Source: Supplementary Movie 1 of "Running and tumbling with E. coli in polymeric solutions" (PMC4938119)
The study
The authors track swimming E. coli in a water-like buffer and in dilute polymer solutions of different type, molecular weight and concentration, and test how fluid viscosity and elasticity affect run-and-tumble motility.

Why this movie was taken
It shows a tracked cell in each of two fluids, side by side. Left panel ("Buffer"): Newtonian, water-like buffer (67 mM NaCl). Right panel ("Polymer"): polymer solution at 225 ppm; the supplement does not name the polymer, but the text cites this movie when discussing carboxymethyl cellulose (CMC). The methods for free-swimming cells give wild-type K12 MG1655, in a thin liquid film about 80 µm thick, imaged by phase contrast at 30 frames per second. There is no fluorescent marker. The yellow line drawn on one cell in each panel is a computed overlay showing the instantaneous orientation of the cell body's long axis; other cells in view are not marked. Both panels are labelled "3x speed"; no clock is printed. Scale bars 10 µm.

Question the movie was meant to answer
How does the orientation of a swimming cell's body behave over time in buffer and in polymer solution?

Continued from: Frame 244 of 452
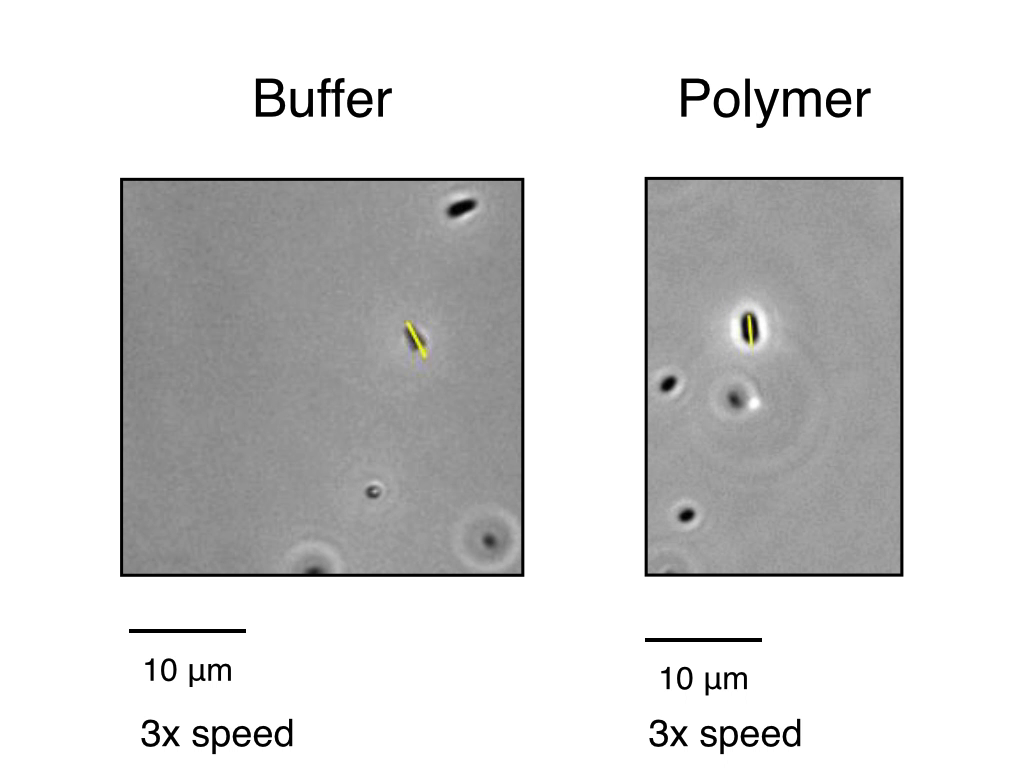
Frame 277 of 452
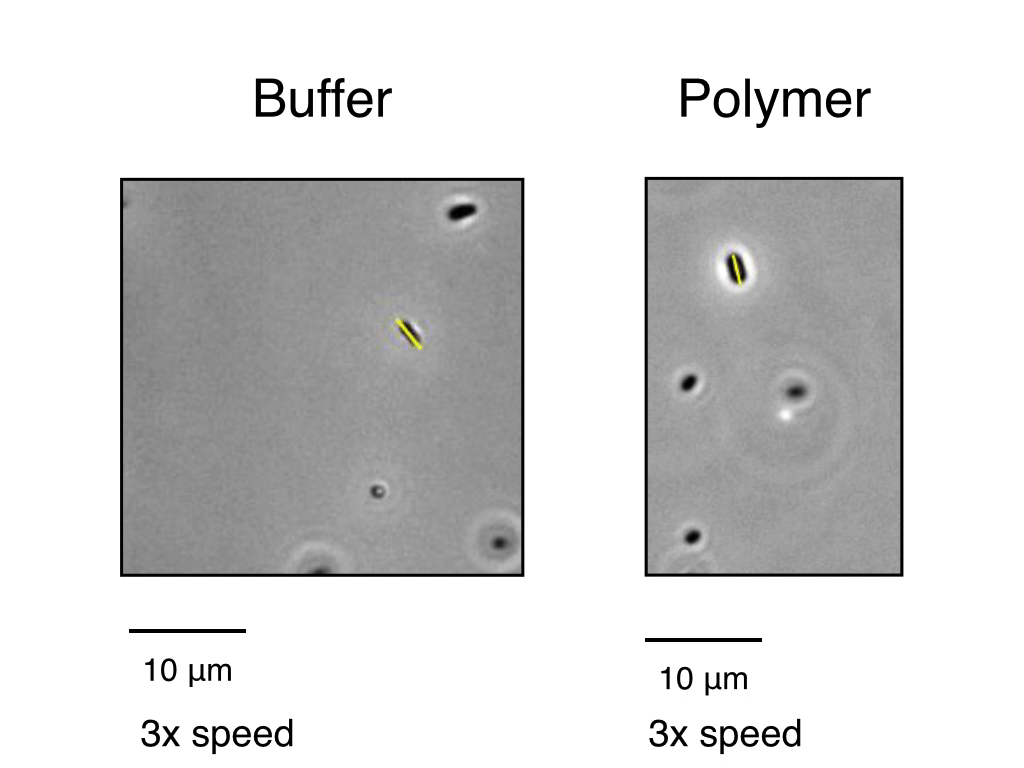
The buffer cell wobbles as strongly as before but makes less headway. Its body tips from just under 30° to just over 50° from upright, comes back to about 10° and pauses, then swings rapidly past 50° before easing to 40°. The swings keep their width and interval, yet the cell nets just under 1 µm, against about 2 µm in most earlier intervals. Its neighbours move only 0.3–0.4 µm, in differing directions, so no clear counter-drift accounts for this. Weaker thrust, motion out of plane or a brief loosening of the bundle are possible, though the body stays in focus. The repeated return still favours off-axis thrust over a tumble, but net travel this short says little about the mean heading.

The unmarked buffer rod turns about 30° and returns almost in place, so it remains a plausible Brownian rotor.

The polymer cell advances about 5 µm while its axis gradually turns about 10°, repeating the gentle curve of its fourth recorded interval. It provides no new evidence about the polymer's effect.

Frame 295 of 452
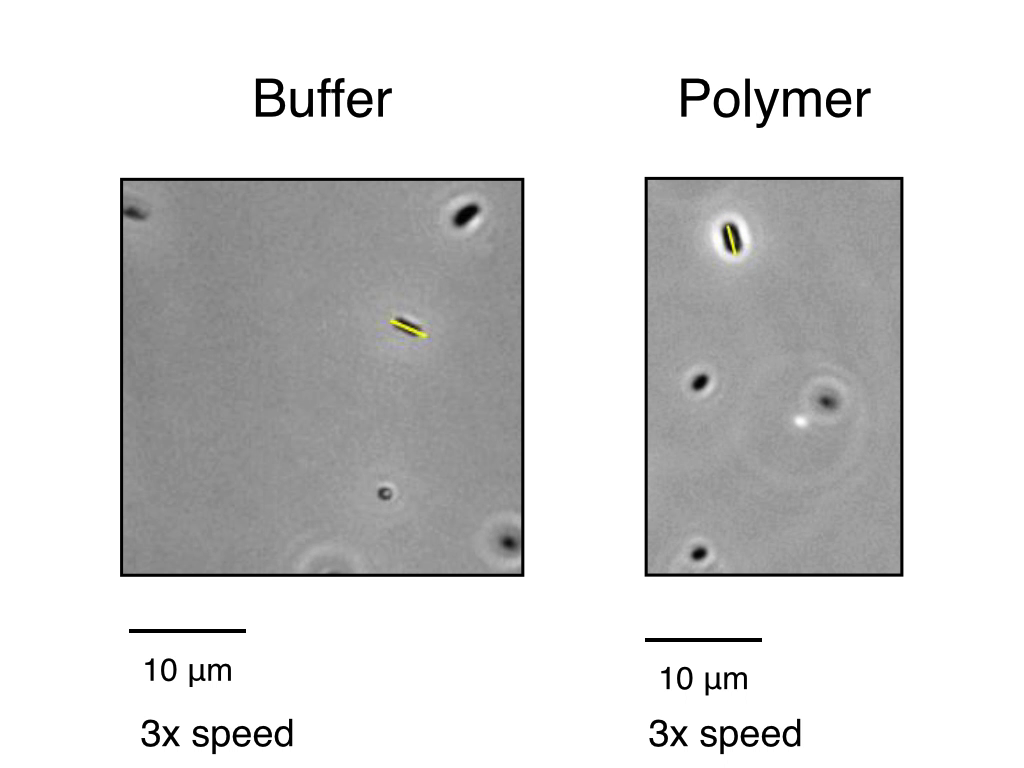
The buffer cell makes another wide swing while still gaining little ground. Its body comes up from about 40° to 20° from upright, pauses, then tips steadily to nearly 70°, slowing as it gets there. It moves only about 0.4 µm. Two neighbours move 0.4–0.7 µm partly the other way, so swimming against drift could explain some of the short travel, but Brownian wandering could produce shifts of this size, and weaker thrust is equally possible. The bundle is probably still pushing off-axis. The swing equals the widest tilt seen earlier, from which the body came back, but a tumble cannot be excluded until this one returns too.

The unmarked buffer rod turns about 25–30°, mostly late and nearly in place, so it remains a plausible Brownian rotor.

The polymer cell advances about 2.5 µm with its axis within a few degrees of 15° from upright, replaying the slower end of its run.

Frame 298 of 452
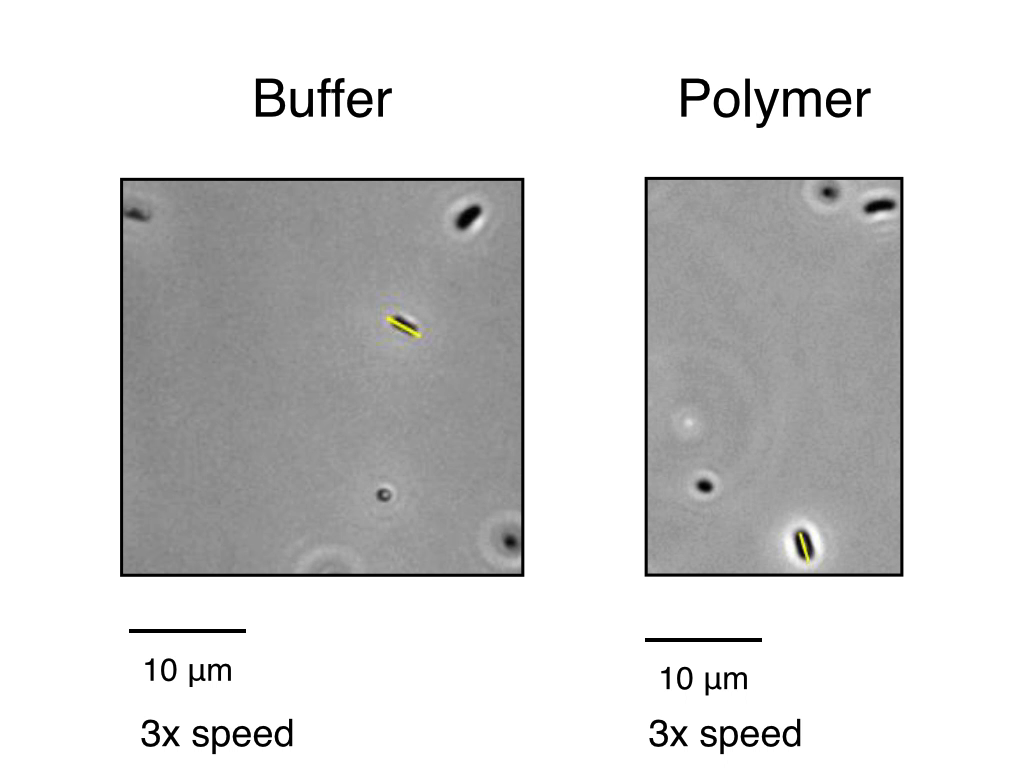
The polymer cell has not reversed. It reappears about 27 µm back along its path, the rod's neighbours change all at once, and this comes 147 frames after the previous jump, so the clip has almost certainly restarted a second time. The rest of the polymer panel will probably replay the same tumble-free run. The comparison therefore sets one short polymer run against one longer buffer track, and the repeats should not be counted as further evidence of a steady body.

The buffer track continues unbroken. Its cell's axis eases from just over 65° to about 60° from upright, which may be the start of the return expected from wobble, but so small a change cannot yet exclude a tumble. The body shifts about 0.4 µm, roughly along its tipped axis, while neighbours move less, some the other way. That fits continued propulsion, although the body's own precession could contribute over a single step between camera images.

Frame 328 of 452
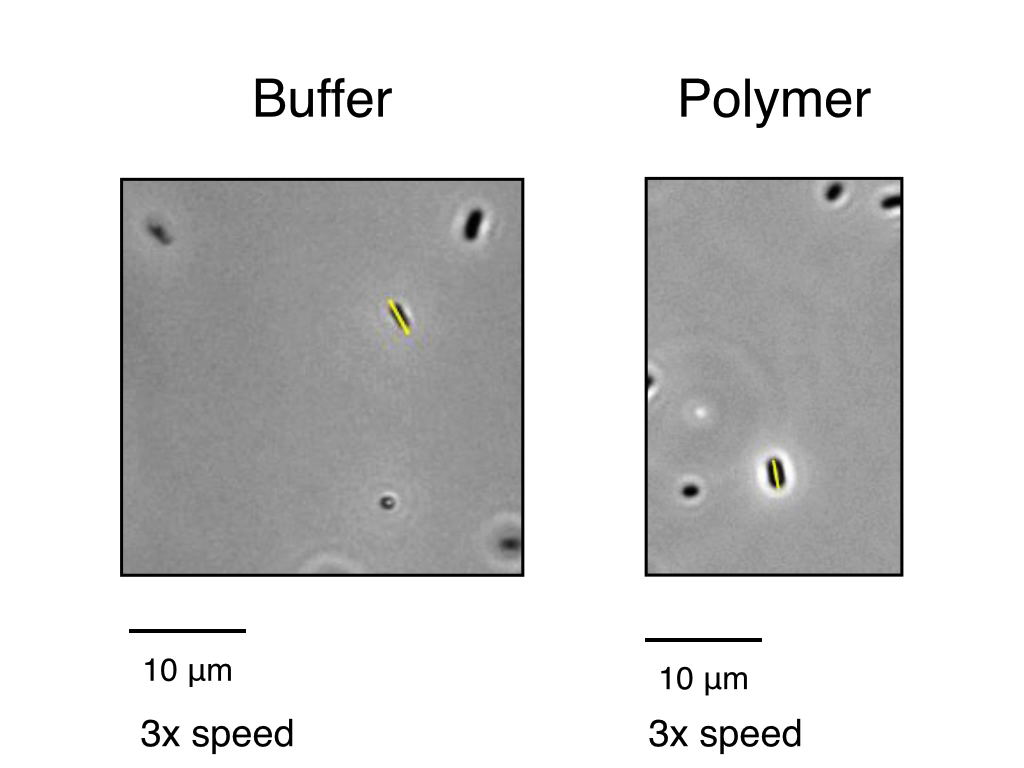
The buffer cell's axis returns, so its earlier swing to nearly 70° was most likely wobble too, not a tumble. The body comes back from about 60° to 20° from upright, tips to nearly 70°, then returns to about 30°. The cell nets about 1 µm while two neighbours drift roughly 0.8 µm, and a third about 2 µm, in roughly the opposite direction. Relative to the first two it advances about 1.6 µm, along a line about 25° from upright and inside the swing. Opposing drift may therefore hide some of its swimming, though Brownian wandering could account for much of the neighbours' motion. A bundle pushing off-axis still explains best why the body reverses while the heading persists.

The unmarked buffer rod turns about 30° almost entirely in one sense, so it remains a plausible Brownian rotor.

The polymer cell advances nearly 7 µm with its axis 10–15° from upright, as its run began twice before. This third replay adds no independent evidence of wobble suppression.

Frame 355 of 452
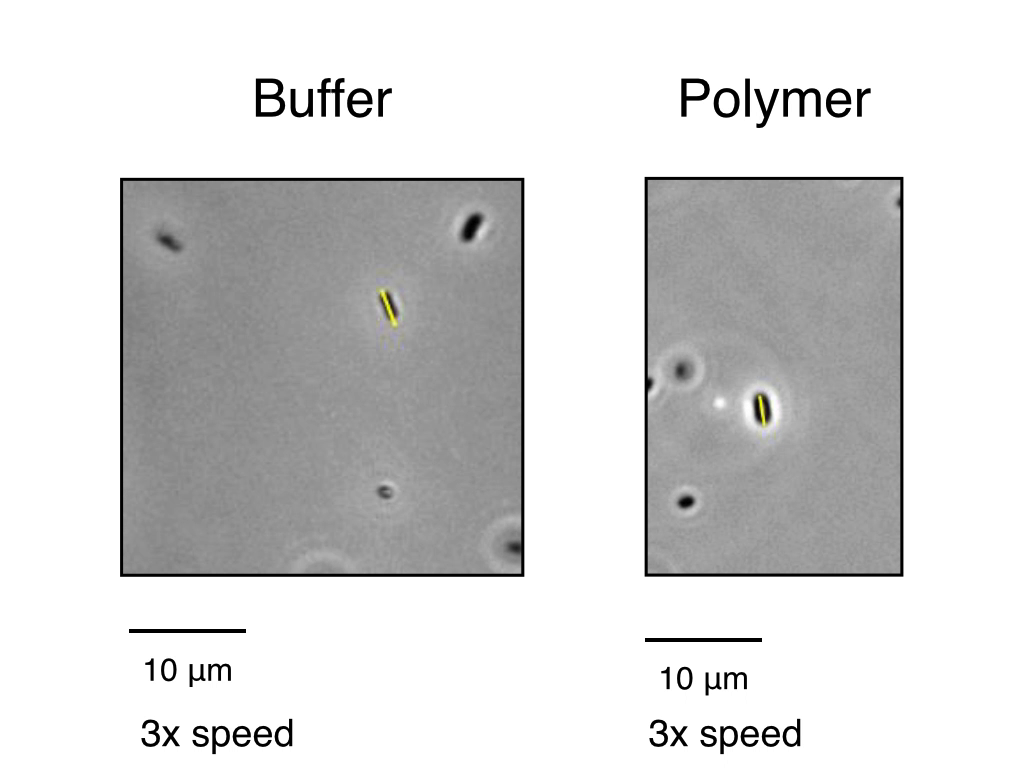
The buffer cell makes one of its widest wobble swings and recovers within the same interval, so a tumble is again unlikely. Its axis rises from about 30° to 10° from upright, tips steadily to almost 75°, then returns to about 20° somewhat faster than it went out. The cell nets about 1.1 µm along a line nearly 50° from upright, still inside the swing but nearer its tipped side. Off-axis thrust from an intact bundle remains the best explanation. Its neighbours now disagree: the small one below moves about 1 µm partly the same way, while a faint rod moves a similar distance nearly opposite. No shared drift can therefore be subtracted, and my earlier drift-corrected advance should be treated as tentative.

The unmarked buffer rod turns back to upright, then swings about 25–30° out again to the same side, nearly in place, as a Brownian rotor might.

The polymer cell advances nearly 6 µm with its axis staying about 5–15° from upright, replaying its second recorded interval and adding no independent evidence.

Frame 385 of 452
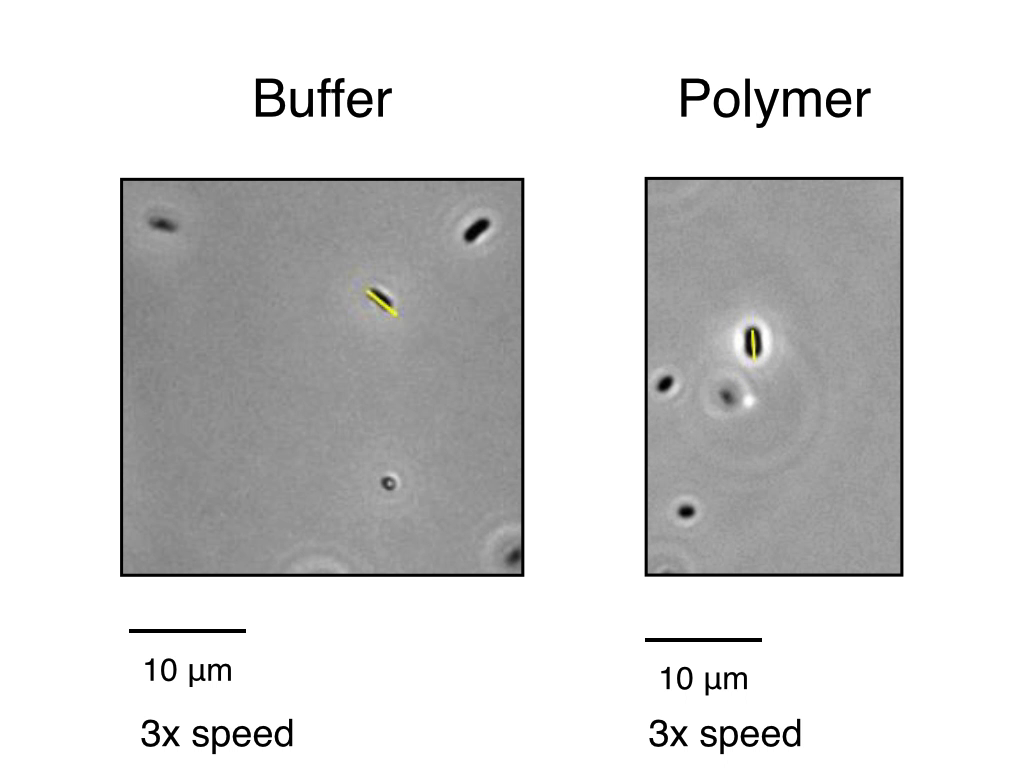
The buffer cell completes another wobble swing and starts the next, so its off-axis bundle is probably still turning the body. Its axis tips from about 20° to just over 70° from upright, fast at first and slower near the extreme, then returns to about 25° before tipping again to nearly 50°. This prompt return again argues against a tumble.

Its propulsion is harder to read. The body shifts only about 0.8 µm, toward the tipped side of the swing, while a faint neighbouring rod moves about 1.6 µm and the small cell below about 0.7 µm, both mostly upright. Net travel alone therefore cannot establish swimming here; the large, fast reversals are stronger evidence of flagellar torque.

The unmarked buffer rod turns about 25°, mostly early and nearly in place, as a Brownian rotor might.

The polymer cell advances nearly 6 µm as its axis moves less than 10°, replaying its third recorded interval without adding independent evidence.

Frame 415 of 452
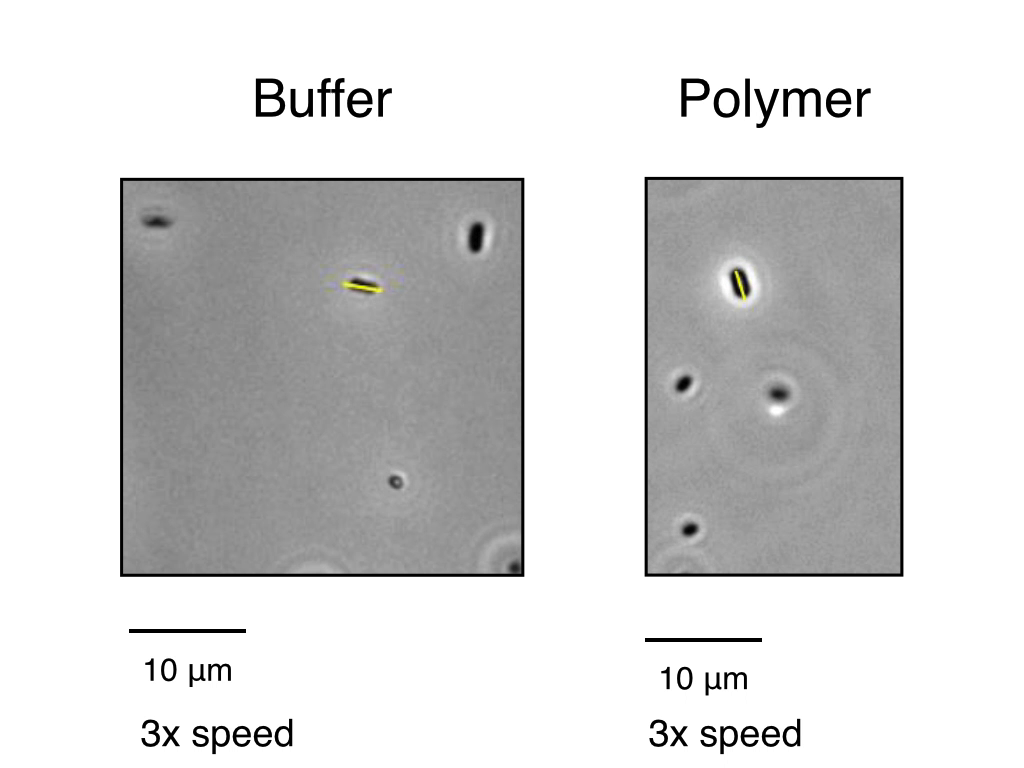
The buffer cell keeps wobbling, and its mean heading is turning further toward the tipped side. Its axis goes from about 50° to 80° from upright, returns to roughly 25°, then swings back to about 85° and lingers there. The first return again favours off-axis thrust over a tumble; the second swing has not yet come back.

Its body advances just over 2 µm along a line roughly 50–55° from upright, while nearby cells move 0.6–0.7 µm in differing directions, so self-propulsion is clearer than in the last interval and its earlier pace is restored. Its travel has ranged between about 10° and 50° from upright before, so wobble seems to be riding on a slowly meandering heading. Rotational Brownian motion or a gradual shift in the bundle could cause this.

The unmarked buffer rod turns about 40° steadily, with little travel, consistent with Brownian rotation.

The polymer cell advances about 5 µm while its axis bends roughly 15°, replaying its fourth recorded interval without adding independent evidence.

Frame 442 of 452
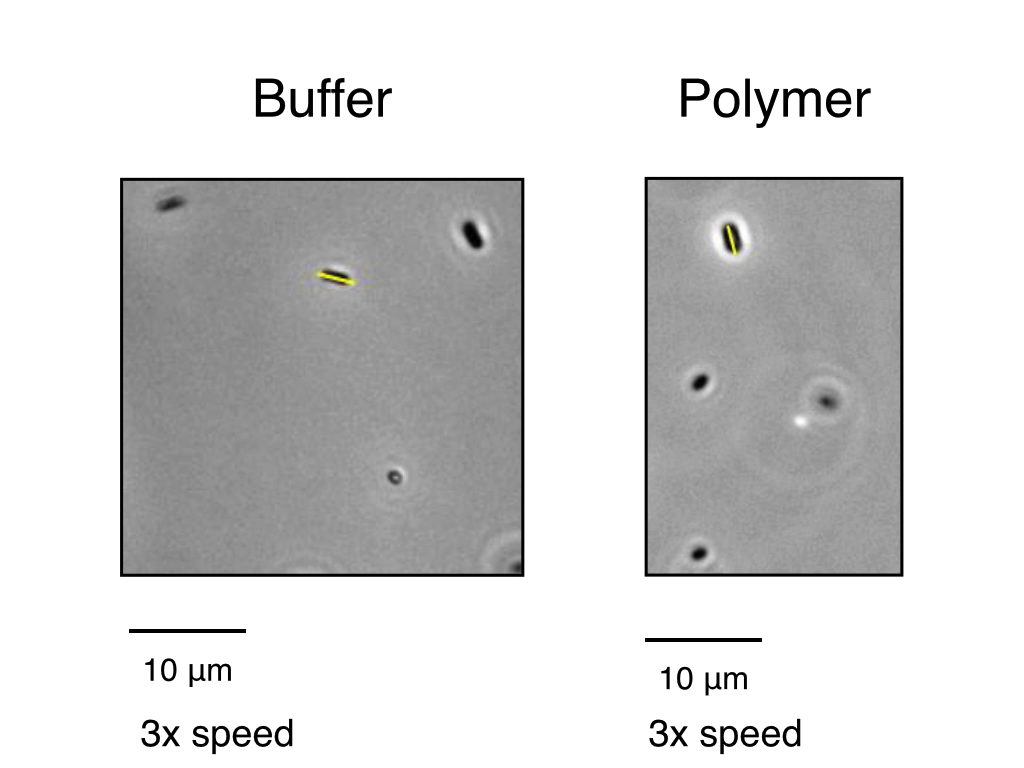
The buffer cell's second swing beyond 80° comes back, so this was again wobble rather than a tumble, now around a turned mean heading. Its axis returns from about 80° to about 45° from upright, tips to nearly 90°, comes back to just under 50°, then swings quickly out past 75°. The cell advances about 2.3 µm roughly 70° from upright, near the middle of that range, while the small neighbour moves only about 0.4 µm in another direction. Body and path have therefore turned together, strengthening the case for slow heading drift under the wobble. Rotational Brownian motion could do this without the off-axis bundle coming apart.

The unmarked buffer rod turns about 30° in one sense almost in place, as a Brownian rotor might.

The polymer cell advances about 4 µm with its axis within a few degrees of 15° from upright, replaying the end of its single recorded run. The contrast is clear for this pair, but cannot separate elasticity from viscosity or differences in flagella.

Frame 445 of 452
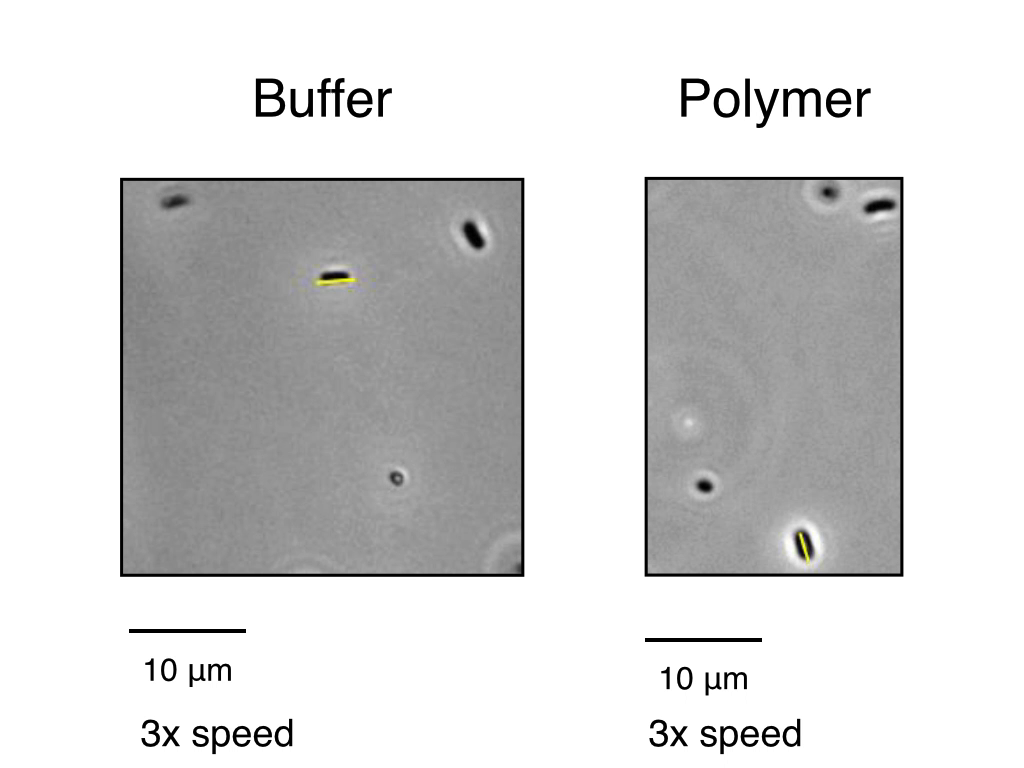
The buffer cell's body is still swinging outward, reaching its widest angle so far. The axis turns almost 20° in a single step between camera images, from just over 75° to roughly 95° from upright, while the body's centre barely moves. Rotation without matching travel fits the off-axis bundle continuing to turn the body. Measured against the recent path, about 70° from upright, this tilt is no larger than many earlier swings, and it comes 18 frames after the last outward extreme, near the usual interval of about 22, so it is probably another wobble swing. Only a return would settle that, and Brownian rotation could contribute to one step. The unmarked buffer rod hardly turns.

The polymer cell has not reversed: it reappears about 27 µm back along its path with different neighbours, again 147 frames after the last jump, so its clip has almost certainly restarted a third time. Its body again lies about 15° from upright. The polymer evidence therefore remains one smooth run without a visible tumble, which cannot show how often cells tumble in this fluid.

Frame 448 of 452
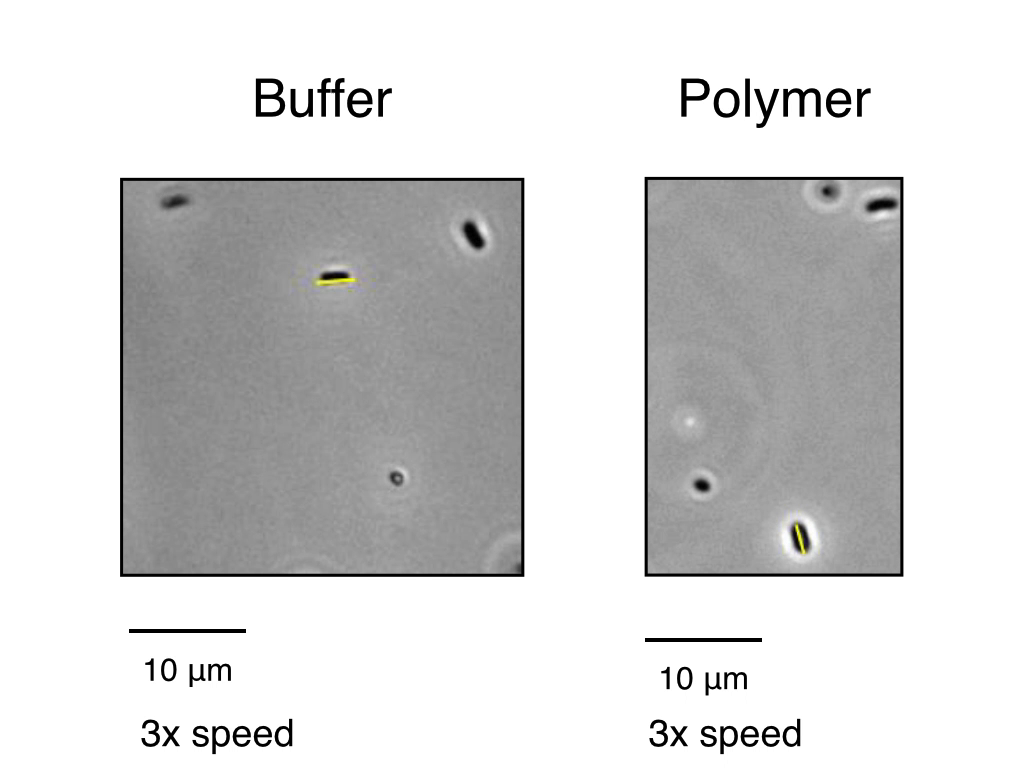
The buffer recording has probably ended and is holding its last image. The tracked cell, the unmarked rod and the other neighbours all keep exactly the same position and angle, whereas even cells without working flagella would jitter by Brownian motion in a water-like fluid. The stillness therefore does not mean that the bundle stopped or the wobble ceased. It also leaves the last outward swing, to roughly 95° from upright, unresolved: wobble remains likelier given the many earlier returns, but the start of a tumble cannot be excluded.

The polymer cell is propelled about 0.7 µm close to its own long axis, which stays about 15° from upright, while its compact dark neighbour shifts only about 0.2 µm. This repeats the opening of the same smooth run, as expected after the restart, so it adds no new evidence on whether polymer suppresses wobble.

